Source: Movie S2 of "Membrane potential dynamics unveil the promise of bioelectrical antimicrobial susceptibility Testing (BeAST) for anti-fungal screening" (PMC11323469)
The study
The authors apply a brief external electric field to budding yeast (Saccharomyces cerevisiae, haploid, W303 background) and use fluorescent dyes to follow plasma and mitochondrial membrane potential, asking whether the response relates to the cells' capacity to proliferate.

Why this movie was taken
It is the thioflavin T (ThT) recording of proliferative, untreated cells; other movies use other dyes or UV-exposed cells. ThT is a positively charged dye used as a membrane-potential indicator: in principle it accumulates more where the inside is more negative. Its fluorescence is shown in a blue colour scale, brighter meaning more signal. Cells lie on an agarose pad on a gold-electrode dish at 30 °C, filmed by widefield fluorescence with a 100× objective. The stimulus is alternating current (±1.5 V, 100 Hz) for 2.5 s; its exact moment in the movie is not stated. Single panel, 240 frames, clock from 0.00 to 20.00 min (about 5 s per frame, calculated). Scale bar 5 µm.

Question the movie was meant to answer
Does ThT fluorescence in proliferative yeast cells change around a brief electrical stimulation, and if so how, when and where in the cells?

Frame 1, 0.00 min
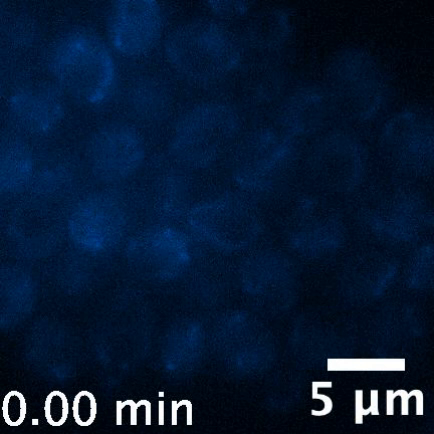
Budding yeast keep the inside of the cell electrically negative, mainly because the plasma-membrane ATPase Pma1 pumps protons out, while potassium transporters and channels such as Trk1 and Tok1 help set the final voltage. That voltage and the proton gradient drive nutrient uptake. Mitochondria add a second, inside-negative step across their inner membrane, so a cation such as ThT could be drawn first into the cytosol and then further into the mitochondria. The wall and multidrug efflux pumps can also limit how much dye enters. The experiment asks whether a brief alternating field shifts this balance, perhaps by opening voltage-sensitive channels, and whether dye then enters or leaves.

The cells now hold little ThT: a crowded layer of round to oval cells, about 3–4 µm across, is only just visible above background. This is probably the pre-stimulus baseline, although the pulse time is not given. Cells already differ, with a few retaining more dye than their neighbours. In several, the dye concentrates in crescents or spots near the cell edge, which could be cortical mitochondria or surface-bound dye; widefield blur prevents a choice. Dim signal does not by itself mean depolarised, since ThT may still be equilibrating and one frame gives no voltage scale.

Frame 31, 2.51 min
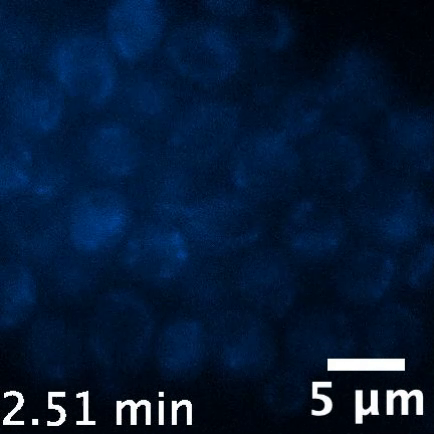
The yeast change course together about 50 seconds in, probably because the pulse arrives then. Between 0.75 and 0.84 min every cell dims slightly, by roughly 5–10%. The signal then turns upward in all of them: it regains its earlier level by about 1.7 min and ends roughly 14% above it. The same clock time brings an abrupt change in some cells of the companion ThT recording of UV-exposed yeast, and the apparatus used earlier on bacteria fired after ten exposures (PMC6511025), so the timing fits. The drop itself is not clear depolarisation, because the cell-free corner darkens too; illumination or dye in the pad may contribute. Nor is there an immediate gain like the fast hyperpolarisation reported in bacteria. The slow climb could be dye following a more negative voltage, but without an unstimulated control the pulse is only the likely trigger.

Within cells, crescents and spots fade, reappear or shift along the periphery over tens of seconds, while the cells stay in place. This favours mobile internal structures over dye fixed to the wall, and cortical mitochondria are the likely candidates, though small focus changes could mimic some of it. A dim centre inside a brighter rim in some cells is probably a vacuole.

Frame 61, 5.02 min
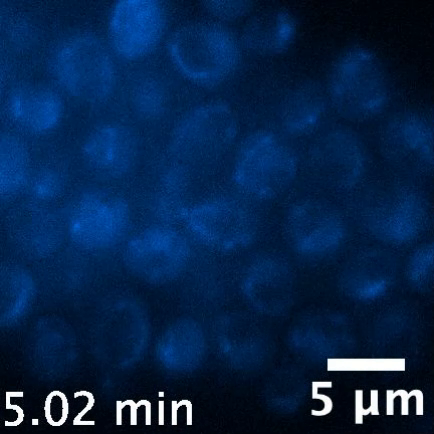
The yeast keep gaining ThT, and faster: brightness climbs about twice as steeply as in the first minutes after the shared dip near 0.84 min, leaving the typical cell about half as bright again as at 2.51 min. The gain is smooth, with no sudden step. A cation drawn slowly through wall and membrane by an inside-negative voltage would load like this. So would a lagging dye response to a pulse-induced hyperpolarisation, for instance through potassium efflux. The rise begins just after the probable pulse, which favours a link, but dye equilibrating at constant voltage is still possible.

The gain is uneven, from about a fifth to three quarters of a cell's earlier signal. Some cells fill diffusely, while others concentrate dye in peripheral crescents or spots that still shift between frames. In a few, a rim surrounds a dark centre, consistent with cytoplasm pressed around a large vacuole. Brighter crescents fit dye passing into cortical mitochondria, where glucose-fed yeast hold most of their ThT in confocal images (PMC10532974), but without a marker this remains a guess.

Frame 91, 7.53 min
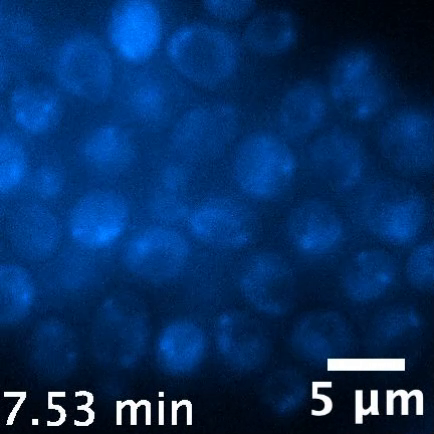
The yeast keep accumulating ThT at much the same pace, and the cells differ in how much they add. Bright, evenly filled cells gain most in absolute brightness, but the large dim cell with a thin rim gains about half again, as large a fraction as the brightest cell. Dim cells are therefore loading too, from a lower start. Fractional gains still range from about a tenth to over a half; a change in illumination would scale all cells alike, so part of the rise must be cell-specific. Voltage, dye permeability or efflux through pumps such as Pdr5 could differ. With no plateau, the dye has probably not reached equilibrium, and brightness reflects uptake history as well as voltage. Slow loading and a delayed response to the pulse both remain possible.

In several cells the signal now fills much of the interior, which suggests more dye in the cytosol, though out-of-focus light contributes. Peripheral concentrations persist but rearrange: one cell's crescent gives way to separate spots, and another's bright patch shifts to the opposite side of its rim. That again fits moving cortical mitochondria, still unproven without a marker.

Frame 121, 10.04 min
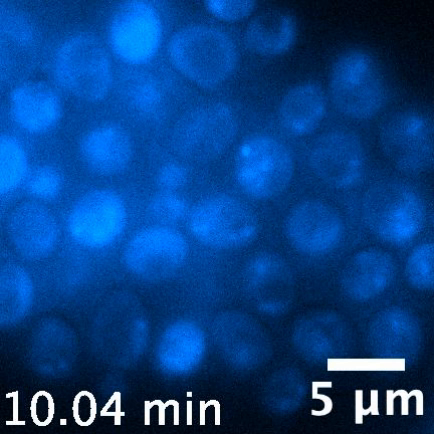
The yeast load ThT faster, and in the better-loaded cells the dye now looks cytosolic rather than mainly peripheral. One bright cell keeps a basal spot until about 9.1 min, loses it by 9.3 min and then glows almost evenly apart from a faint spot on its other side; a small round cell at the lower edge loses its distinct spots by about 8.8 min. Cytosolic dye may now mask the mitochondrial signal. Mitochondria losing voltage would look similar: in other yeast, uncoupling releases ThT into the cytosol and raises total fluorescence, because concentrated mitochondrial dye is quenched (PMC10532974). In HeLa cells, ThT with 405 nm light itself depolarises mitochondria (PMC10679866). Binding to cell contents may add to the rise.

Exclusion from the probable vacuole is clearer: one cell's dye forms a cap around a dark indentation. Dim oval cells still show faint rims and shifting peripheral patches, and the large one gains only about a fifth, against nearly a half in the strongest loaders. The brightest oval cell gains about a third, so it is not near equilibrium. The rise is gradual, with no new shared step.

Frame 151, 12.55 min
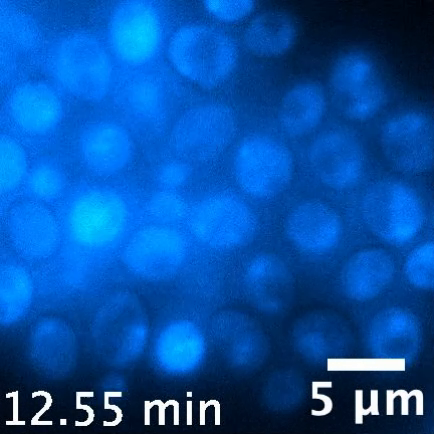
The yeast are still taking up ThT, with no shared step or plateau. Haze between crowded cells rises too, probably light from out-of-focus cells, so part of each cell's apparent gain is not its own dye.

One heavily loaded cell shows a basal spot that comes and goes: it is clear at about 10.5 min, fades by 11.0 min, returns at 11.2–11.4 min, then gives way to a stronger, more even glow by 11.7 min. A mitochondrial cluster passing through focus would flicker like this; mitochondria releasing dye would more likely lose it for good, and other cells keep their patches, which argues against a general mitochondrial collapse. The large dim oval cell now gains about half again, with a clearer rim and a lateral patch that recurs in much the same place, so it is filling rather than excluding dye. Rims around dark centres also sharpen in other cells, consistent with vacuoles still taking up little dye.

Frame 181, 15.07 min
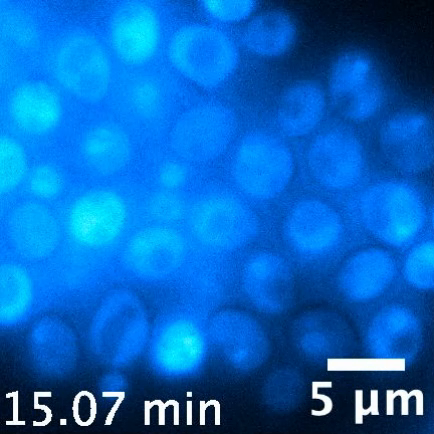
The yeast keep loading ThT through 15 min, with no plateau and no new shared step, so the climb that began near the probable pulse simply continues. Bright cells add most in absolute terms, while several dim cells gain as large or larger a fraction of what they held. Haze among the crowded cells rises as well and inflates part of the gain.

Dye-poor compartments now stand out better against the filling cytosol. One cell shows a rounded dark area by 15.07 min, and the large oval cell ends with a bright rim around an oblique dark band. These are probably vacuoles: in other yeast the vacuole excludes ThT, most likely because its lumen is positive relative to the cytosol (PMC10532974), though a focus shift may sharpen them here. The oval cell's lateral patch fades, returns and fades again; a mobile mitochondrial cluster is a possible source. Another lower-edge cell keeps a compact basal spot while its cytosol brightens, which argues against general mitochondrial dye release.

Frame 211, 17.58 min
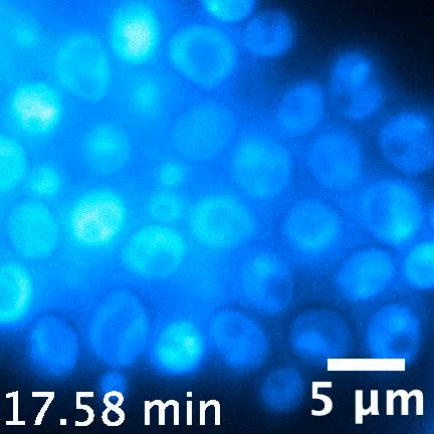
The yeast continue to take up ThT, but no longer in parallel. Heavily loaded cells in the crowded region brighten further, whereas the bright cell at the lower edge peaks near 15.9 min, slips by about 4% by 17 min and ends where it began. Its uptake and efflux may have balanced for a while, or its voltage changed; a focus change could also hide a small gain. Cells along the sparse edge disagree: some gain only about a tenth, while others, including the small round cell beyond the lower edge, gain a third to a half. That cell sits in dark surroundings, so its gain is probably real uptake. Overall the climb has stopped accelerating.

Inside cells, dye-poor areas are changing. The oval cell's oblique dark band and another cell's dark indentation lose contrast, whereas the cell beside the level bright one loses its compact basal spot by about 15.9 min and shows a small dark area from 16.3 min onward. Vacuoles and mitochondria moving through focus fit these opposite changes better than dye entering all vacuoles.

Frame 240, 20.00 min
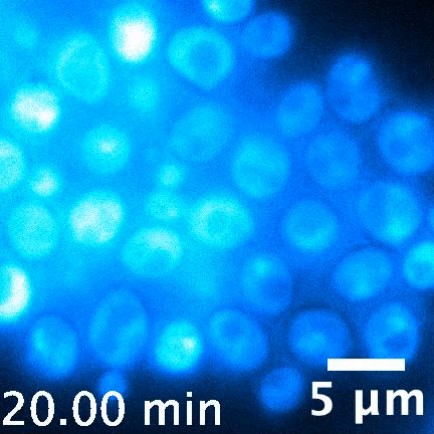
The yeast end the recording still gaining ThT, with no new shared step. The climb is steady rather than accelerating, and in several cells toward the sparse edge it slows to less than a tenth over these minutes. The most heavily loaded cells reach the top of the display scale, so their further gain can no longer be judged. Haze rises too, but cells in darker surroundings also brighten, the small round one beyond the lower edge by about a third, which supports real uptake. The bright lower-edge cell resumes a modest gain and keeps its lateral spot, so its earlier pause was not a lasting balance.

Dye-poor centres persist inside filling cytosol, as expected for vacuoles. One small oval lower cell's lateral patch sharpens while its cytosol fills, so at least some cells still hold concentrated dye, possibly in mitochondria.

Overall, ThT rises unequally in every cell measured after the small shared dip near 0.84 min, the probable pulse, to roughly six to ten times its starting brightness on the display scale. Lasting hyperpolarisation, slow loading at steady voltage and light-driven release from mitochondria would all fit; an unstimulated control is needed to decide.

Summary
Budding yeast keep their interior negative, mainly because Pma1 pumps protons out, and mitochondria add a further negative step. Cationic ThT should therefore accumulate in the cytosol and then in mitochondria, while the wall and efflux pumps slow its net entry. Here the cells began nearly dark (0.00 min) and drifted slightly down until all dimmed together by roughly 5–10% at 0.75–0.84 min, probably at the pulse. From that moment every measured cell gained dye, passing its starting level by about 1.7 min and climbing faster until about 14 min, then steadily to 20.00 min. By the end cells were roughly six to ten times their starting brightness on the display scale, and the brightest reached its top. Early dye sat in shifting peripheral crescents and spots, possibly mitochondria. From about 9 min, many well-loaded cells glowed more evenly. Dye-poor centres persisted in several cells, probably vacuoles. Haze from crowded neighbours inflated part of the gain, and one bright cell paused between about 16 and 18 min.

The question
The movie answers this partly. ThT fluorescence changes in two ways: a small shared dip at 0.84 min, then a sustained rise in all measured cells (compare 0.84, 2.51, 5.02, 10.04 and 20.00 min). The signal spreads from peripheral patches to most of the cytosol. The dip marks the probable pulse: the companion ThT recording of UV-exposed yeast changes abruptly at the same clock time, and the bacterial apparatus fired after ten exposures (PMC6511025). Part of the dip is not cellular, since the cell-free corner darkens too. The turn from slight decline to gain at that moment fits a pulse-triggered hyperpolarisation, but it is much slower than the response reported in bacteria, and no unstimulated control is shown. Slow loading at constant voltage, raised permeability, or mitochondria releasing quenched dye could also raise the signal. Voltage cannot be read from brightness alone.

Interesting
First, the slow rise could be partly made by the dye and the light. ThT with 405 nm light depolarises mitochondria in HeLa cells (PMC10679866), and mitochondrial release brightens yeast because concentrated dye is quenched (PMC10532974). I am unsure how much this matters here. Unpulsed cells imaged identically, and pulsed cells imaged with fewer exposures, would separate light from pulse.

Second, peripheral patches lose relative contrast as the cytosol fills, yet the extra brightness of the patches also grows. Masking of mitochondrial dye is therefore more likely than complete release, though partial depolarisation is possible. A matrix-targeted fluorescent protein, with an uncoupler as control, would test both.

Third, the cells that start brightest mostly end brightest, whether crowded or at the margin, and their fold gains differ much less than their final brightness. Much of the cell-to-cell difference was therefore present before the probable pulse, although haze and the unknown black level of the display make fold gains approximate. Voltage, efflux, cell age or dye supply could set it. Confocal imaging of *pdr5*Δ cells, with the subsequent division of each tracked cell, would separate these.

